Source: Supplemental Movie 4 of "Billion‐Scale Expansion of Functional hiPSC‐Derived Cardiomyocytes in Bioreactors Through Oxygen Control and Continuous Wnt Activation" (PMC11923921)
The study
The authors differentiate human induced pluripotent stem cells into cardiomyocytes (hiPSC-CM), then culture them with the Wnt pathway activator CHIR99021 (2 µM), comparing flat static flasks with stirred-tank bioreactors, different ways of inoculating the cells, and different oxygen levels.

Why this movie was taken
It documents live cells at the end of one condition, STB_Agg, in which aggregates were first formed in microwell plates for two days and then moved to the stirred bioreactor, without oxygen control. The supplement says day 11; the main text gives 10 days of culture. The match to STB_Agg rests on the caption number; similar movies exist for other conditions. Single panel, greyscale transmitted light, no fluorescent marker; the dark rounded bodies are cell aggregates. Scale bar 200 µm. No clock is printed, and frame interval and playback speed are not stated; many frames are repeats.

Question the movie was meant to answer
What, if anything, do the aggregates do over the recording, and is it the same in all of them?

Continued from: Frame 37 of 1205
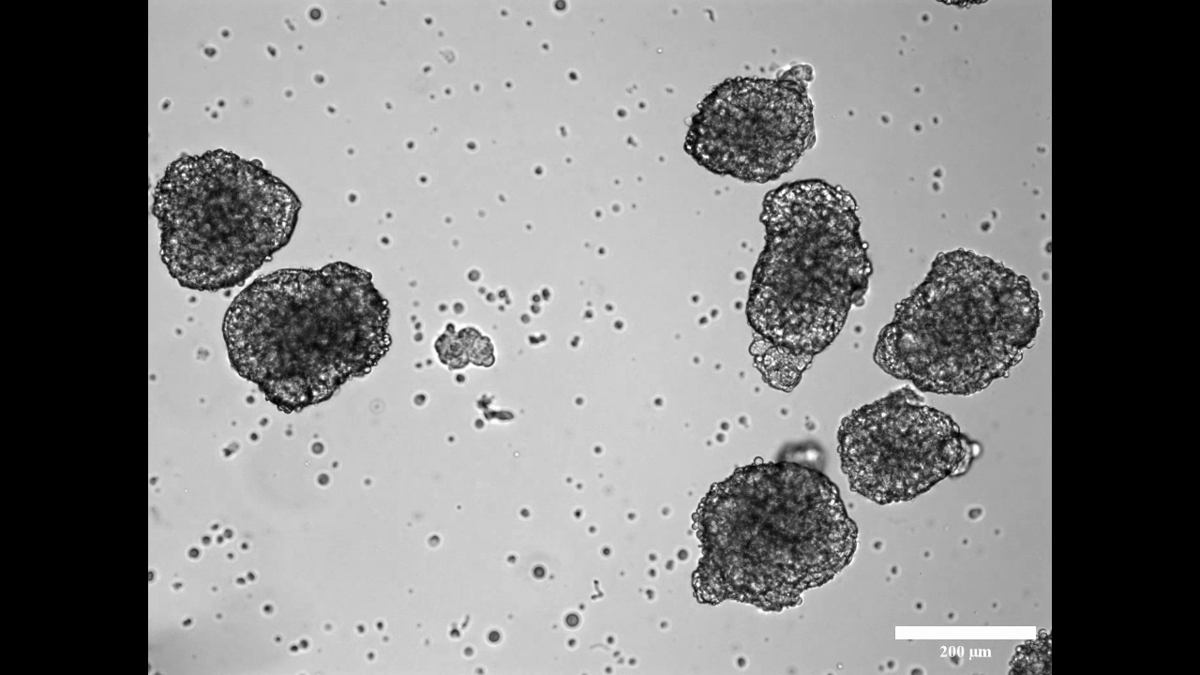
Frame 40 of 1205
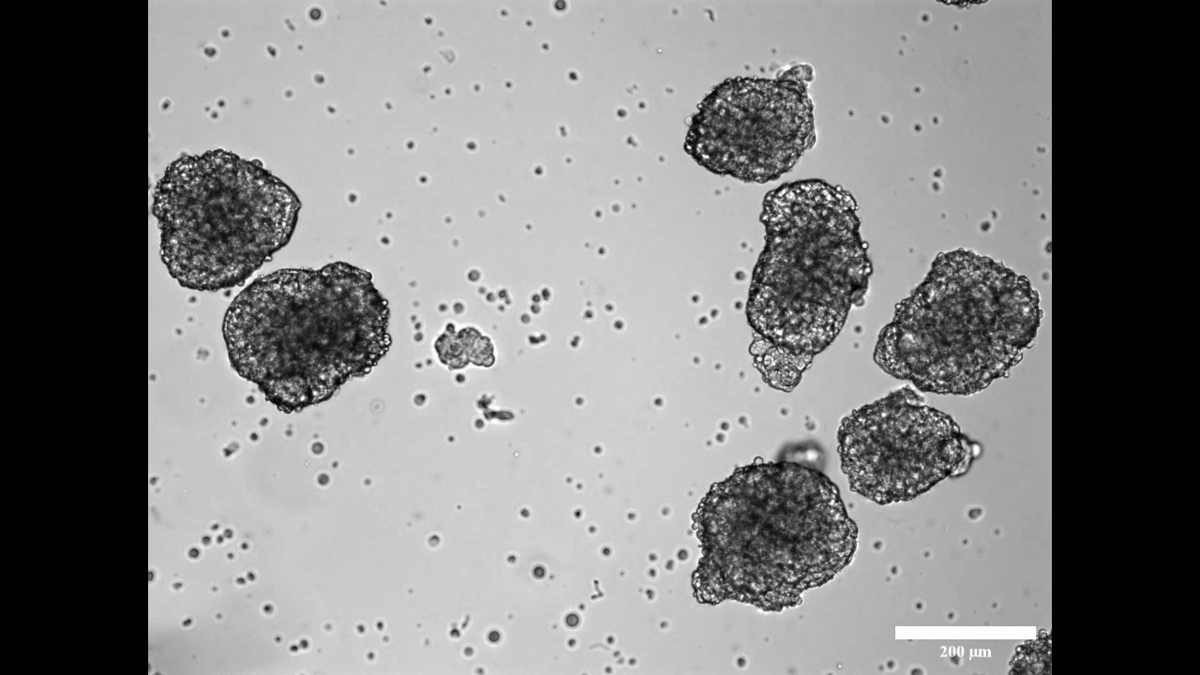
The smaller aggregate is now the main mover, still contracting, and the broad aggregate makes the last of its return. The smaller one's protruding cap leads the displacement, perhaps because that end is free to swing while the peak facing the broad neighbour is more restrained.

The small pale clump is thin enough for its individual rounded cells to be resolved, so even a twitch in a few of them should show, yet their borders do not shift. Whether it contains any working cardiomyocytes cannot be told without a marker. The aggregate facing it and the loose cells around it are also still, so nothing is stirring the nearby medium. The elongated and large aggregates show no beat yet.

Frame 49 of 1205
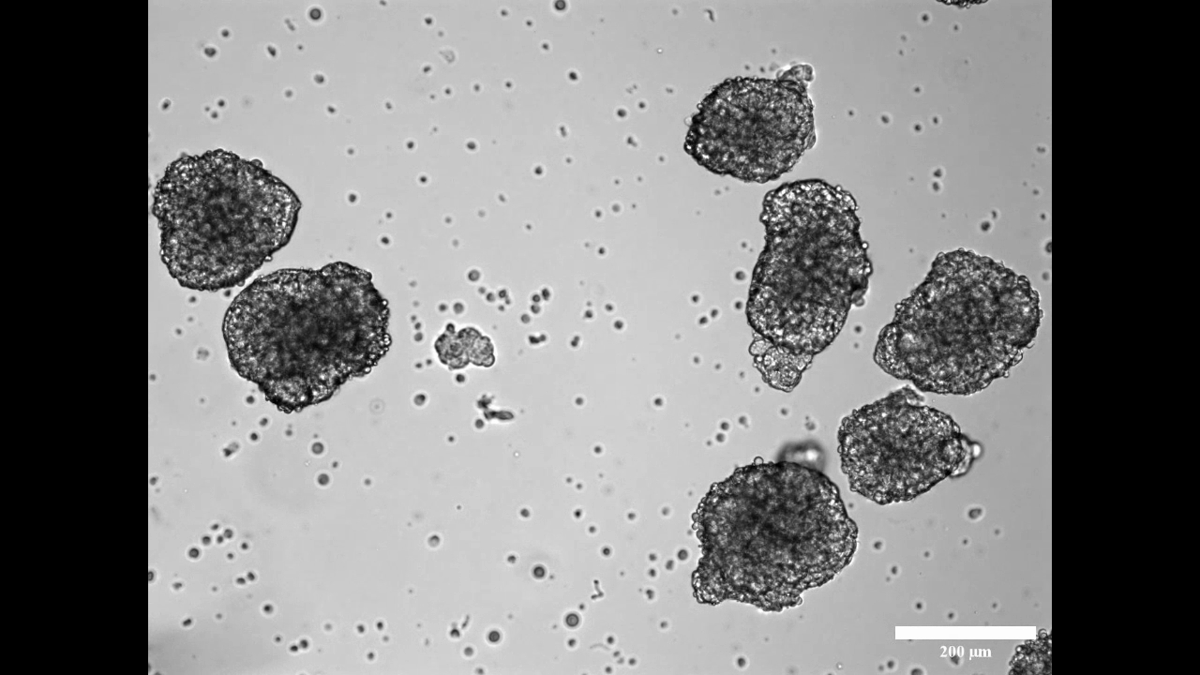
The broad aggregate has come to rest, and the smaller one goes on contracting alone. The smaller aggregate's cap and margins shift by a further third of a micrometre or so, whereas the broad aggregate's surface cells settle into fixed positions. One complete relaxation has therefore been followed in the broad aggregate, over about 50 frames, while its neighbour went through the rise of a beat.

The large aggregate keeps its rounded margin and the single cell budding from its surface, and the elongated one keeps its pale lobe, so neither is pulling. The pair beside the small pale clump is at rest. The cardiomyocytes in the still aggregates may simply be in the longer part of a slow cycle, in which the membrane drifts back toward threshold.

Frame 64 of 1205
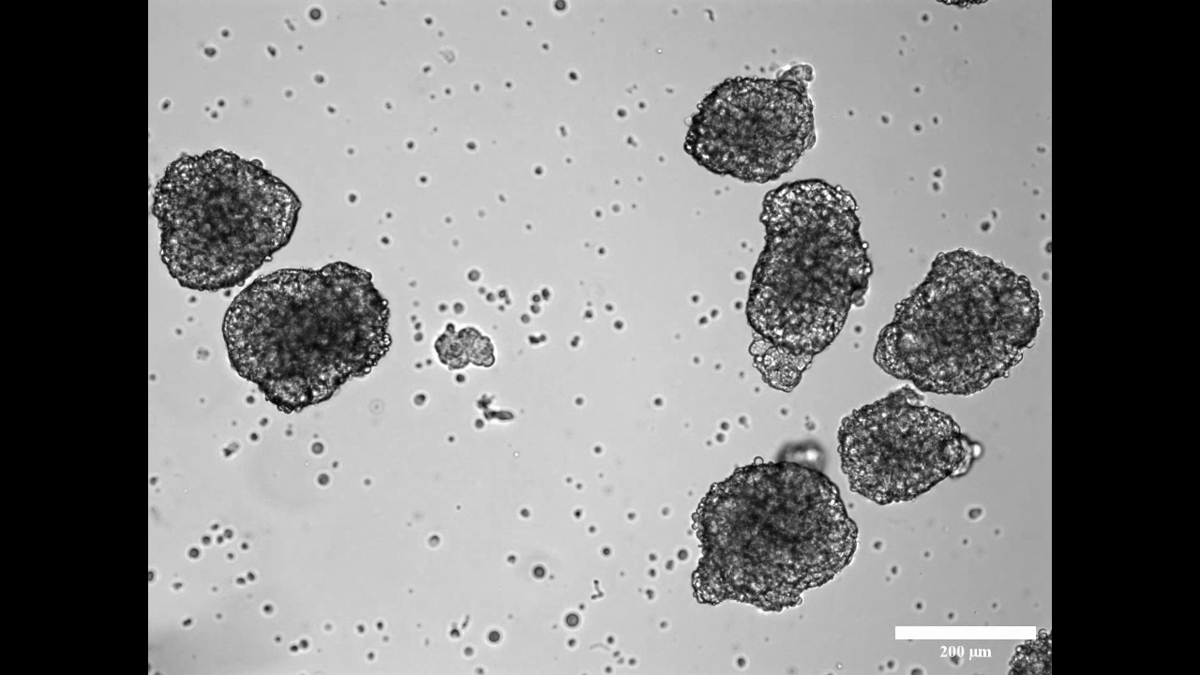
The smaller aggregate reaches the top of its contraction and slows there. Its cap and margin move less with each step, as expected when sarcomere pull is balanced by the tissue's own stiffness and calcium begins to fall. Its rise has taken about 45 frames. At this moment it is the only aggregate clearly contracted.

The broad aggregate beside it is fully relaxed, and the elongated and large aggregates and the pair beside the small pale clump are at rest. No slow change shows: no aggregate rounds up, takes in its loose lobe or fuses with a neighbour. In other spheroids such remodelling takes hours, so its absence is expected in a short recording. The smaller aggregate's beat should end with a return toward its earlier position if it is elastic tissue rather than a drifting body.

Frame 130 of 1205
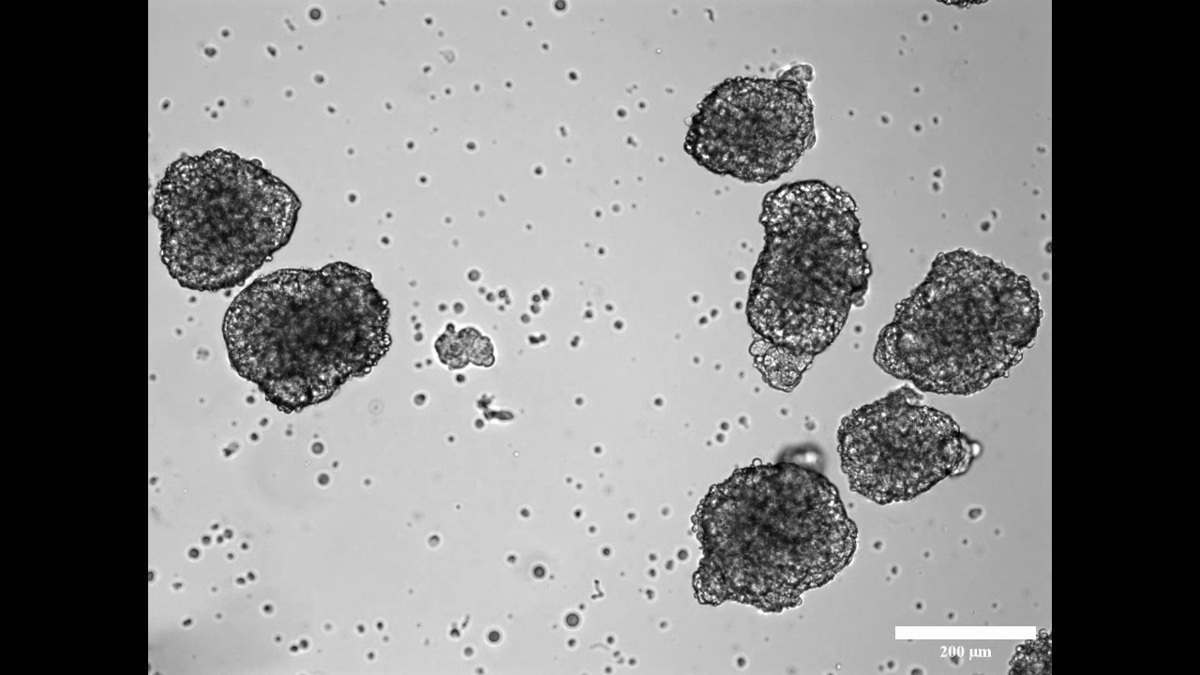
Four more aggregates beat in this interval, each starting at its own time or nearly so. The smaller aggregate first relaxes and moves back toward its earlier position by about frame 97, completing a stroke and recoil. The partial aggregate at the field's edge then contracts from about frame 82, the partner of the clump-side aggregate from about 94, and the elongated and large aggregates both from about 112. The elongated one's free end draws toward its middle by more than a micrometre, and its pale lobe is tugged along. The large one shifts and shortens.

The two simultaneous starts could be coincidence, since these aggregates do not touch. The contracting bodies deform internally while loose cells nearby stay put, so this is active force. The broad and clump-side aggregates rest throughout. The aggregate beyond the elongated one's lobe-free end does not move at all.

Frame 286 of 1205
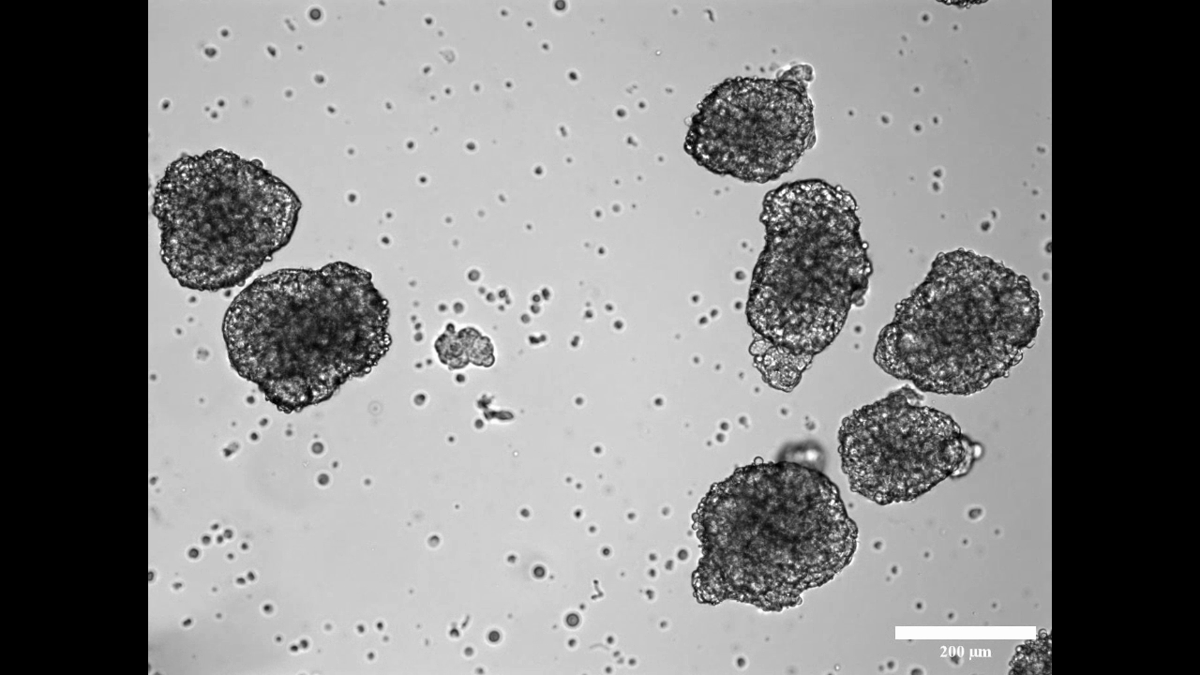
The beats already under way finish, and two further aggregates contract in turn. The large aggregate peaks near frame 145, with parts of it displaced by about 3 µm, and is back by about 193. The elongated, edge and clump-side partner aggregates relax over the same stretch. The broad aggregate then contracts quickly from about frame 172, its outer margin drawing in by about 2 µm, and recovers by about 241.

The smaller aggregate begins its second beat near frame 232, peaks around 271 and is still recoiling at the end, so its displaced cap is part of a real stroke that repeats. It rises more slowly than the broad one did, and gives only a slight nudge when that neighbour contracts at 172, so force is barely passed between them. The clump-side aggregate rests, and the one beyond the elongated aggregate's lobe-free end stays motionless beside active neighbours.

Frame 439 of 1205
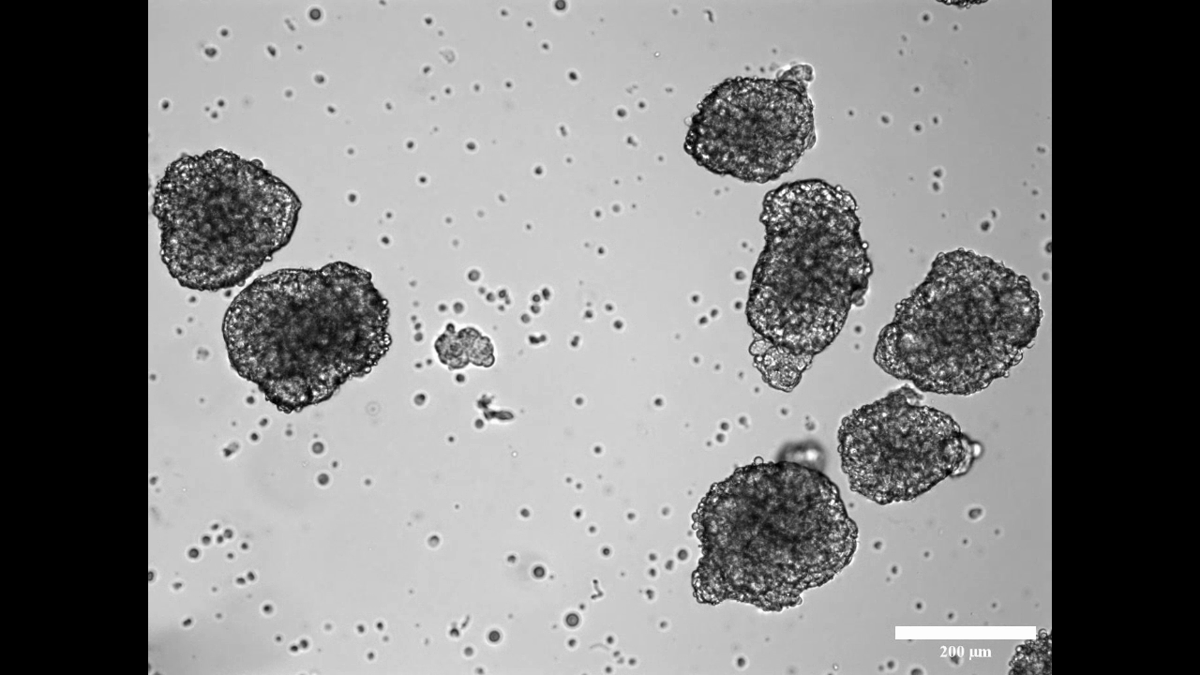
The elongated and broad aggregates each beat again, which establishes that they repeat. The smaller aggregate first completes its recoil by about frame 307. The elongated one then contracts from about 307 to 382, some 195 frames after its previous start. The broad one contracts from about 373 and is almost relaxed again by the end, about 200 frames after its own. Their intervals are alike but their beats start more than 60 frames apart, so they are not firing together.

Both show a fast pull and a slower release, the usual shape of a cardiac twitch, with calcium arriving faster than it is cleared. When the broad aggregate pulls, its smaller neighbour is only nudged and does not fire. The large aggregate and the pair beside the small pale clump stay at rest for the whole interval, so their cycles are much longer. The aggregate beyond the elongated one's lobe-free end remains still.

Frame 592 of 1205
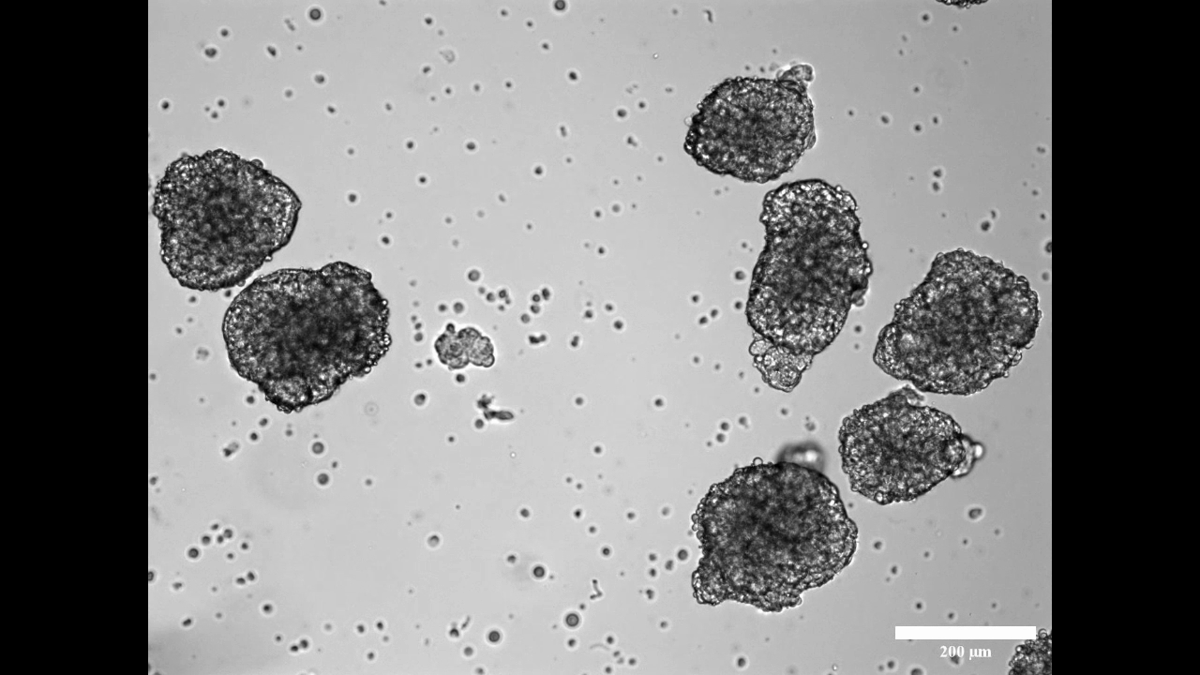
Six aggregates beat in this interval, spread over about 100 frames. The clump-side aggregate contracts first, from about frame 466, narrowing by roughly a micrometre and pulling its beaded surface cells inward. The elongated one follows at about 496, the edge aggregate at 505, the large one at 538, the smaller at 553 and the broad at 562. At the end the broad and large aggregates are relaxing and the smaller one is near its peak, with its cap displaced.

The crowding of starts is probably chance overlap of different cycle lengths, because the same aggregates were spread differently before. The smaller one begins slightly before the broad one, so it is not simply being pushed by that contraction. It missed a beat's worth of time after its last one, about 320 frames against 210 before, so its pacing is irregular. The clump-side partner rests, and the aggregate beyond the elongated one's lobe-free end still does not move.

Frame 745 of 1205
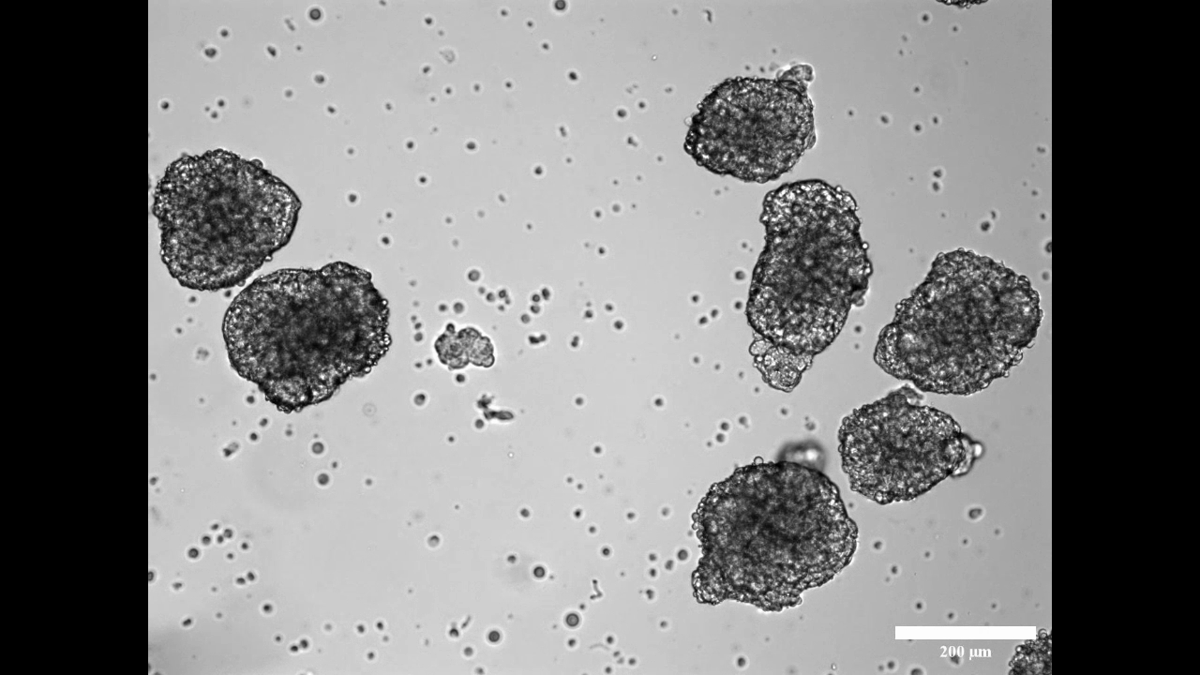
The overlapping beats end, and only two aggregates contract afterwards. The large one relaxes by about frame 616 and the broad and smaller ones by about 635. The clump-side partner then beats from about 664 to 733, some 570 frames after its last beat, which makes it the slowest repeating aggregate so far. The elongated one contracts from about 682 and has almost relaxed by the end, keeping close to its interval of about 190 frames.

The smaller aggregate does not return exactly. Its whole body, cap included, now rests about a micrometre or more farther toward the cap than it did early on. It probably shuffles over its support, partly in steps left behind after beats and partly by slow creep between them. This slow displacement is separate from the beat. The clump-side aggregate is quiet beside its beating partner, so the pair do not share a rhythm.

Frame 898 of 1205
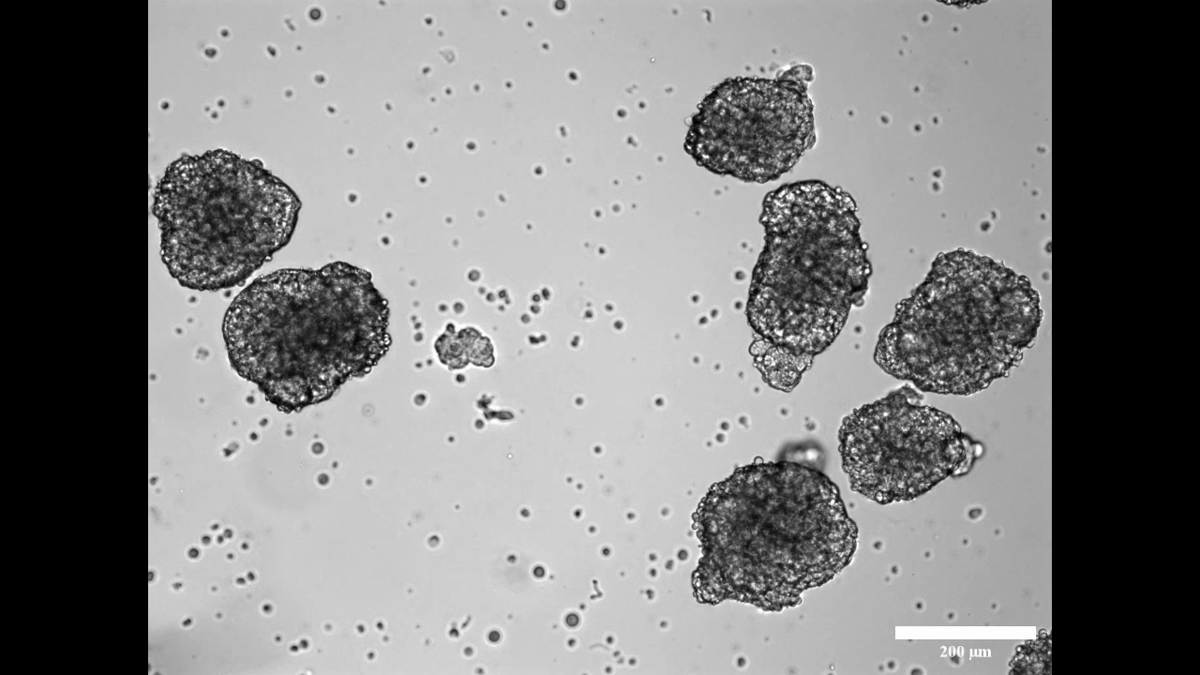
The broad, smaller and elongated aggregates contract here, and the slow ones rest. The broad aggregate pulls from about frame 766, roughly 200 frames after its last start, and recovers by about 844. The smaller one starts within about ten frames of it, as it also did the time before, but rises more slowly and peaks some 40 frames later. The elongated one begins near 877 and is just past its peak at the end.

The close starts of the nearly touching pair raise the possibility that they influence each other, by stretch across the gap or by a thin cell bridge. That is a guess, because the smaller aggregate has also beaten while the broad one was relaxing, and has stayed at rest when it pulled. The large aggregate, the clump-side pair and the edge aggregate do not beat, and the one beyond the elongated aggregate's lobe-free end remains motionless.

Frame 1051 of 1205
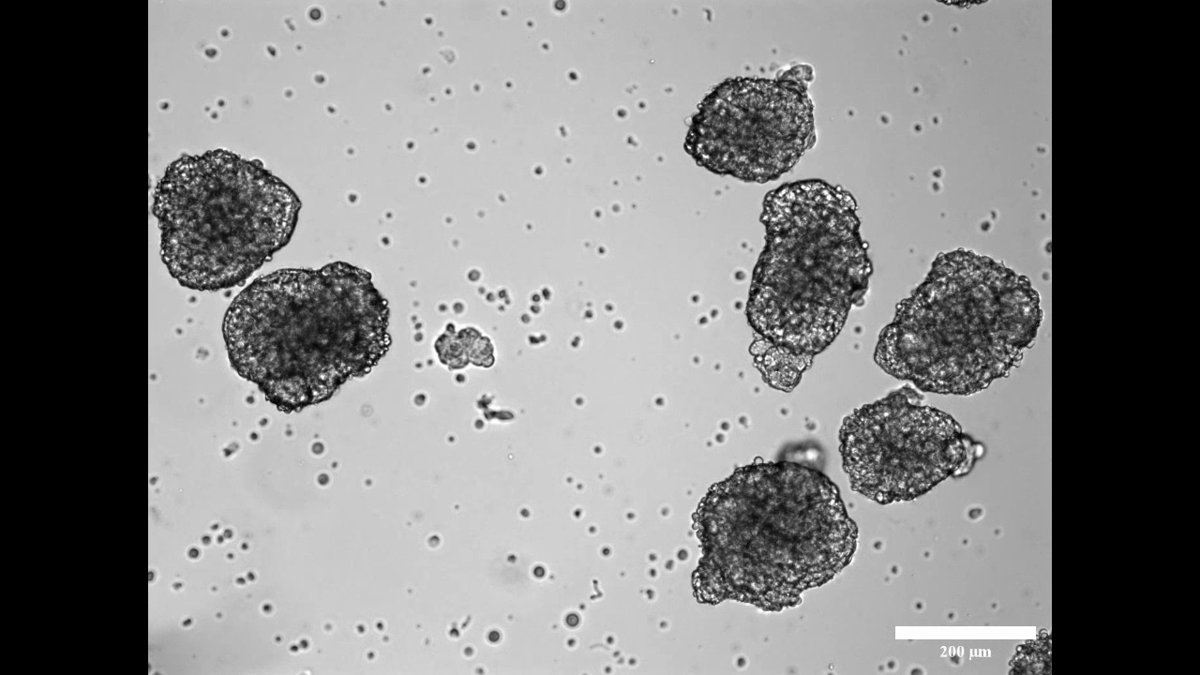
Five aggregates begin beats in this interval, and the elongated one finishes the beat already under way. The elongated aggregate relaxes by about frame 946. The large one contracts from about 925 to 1021, close to 390 frames after its last start. The clump-side aggregate follows from about 955, some 490 frames after its own. The broad one starts at about 967, the smaller one within ten frames of it, and the edge aggregate near 1015.

The cycle lengths now differ more than twofold between aggregates in the same medium, so the pacing must be set by the cells within each one, for example by how many fire spontaneously and how well they are coupled. The smaller and broad aggregates have started together for a third time, although the smaller one led on the first of these. The clump-side partner stays quiet while its neighbour beats. The aggregate beyond the elongated one's lobe-free end again does nothing.

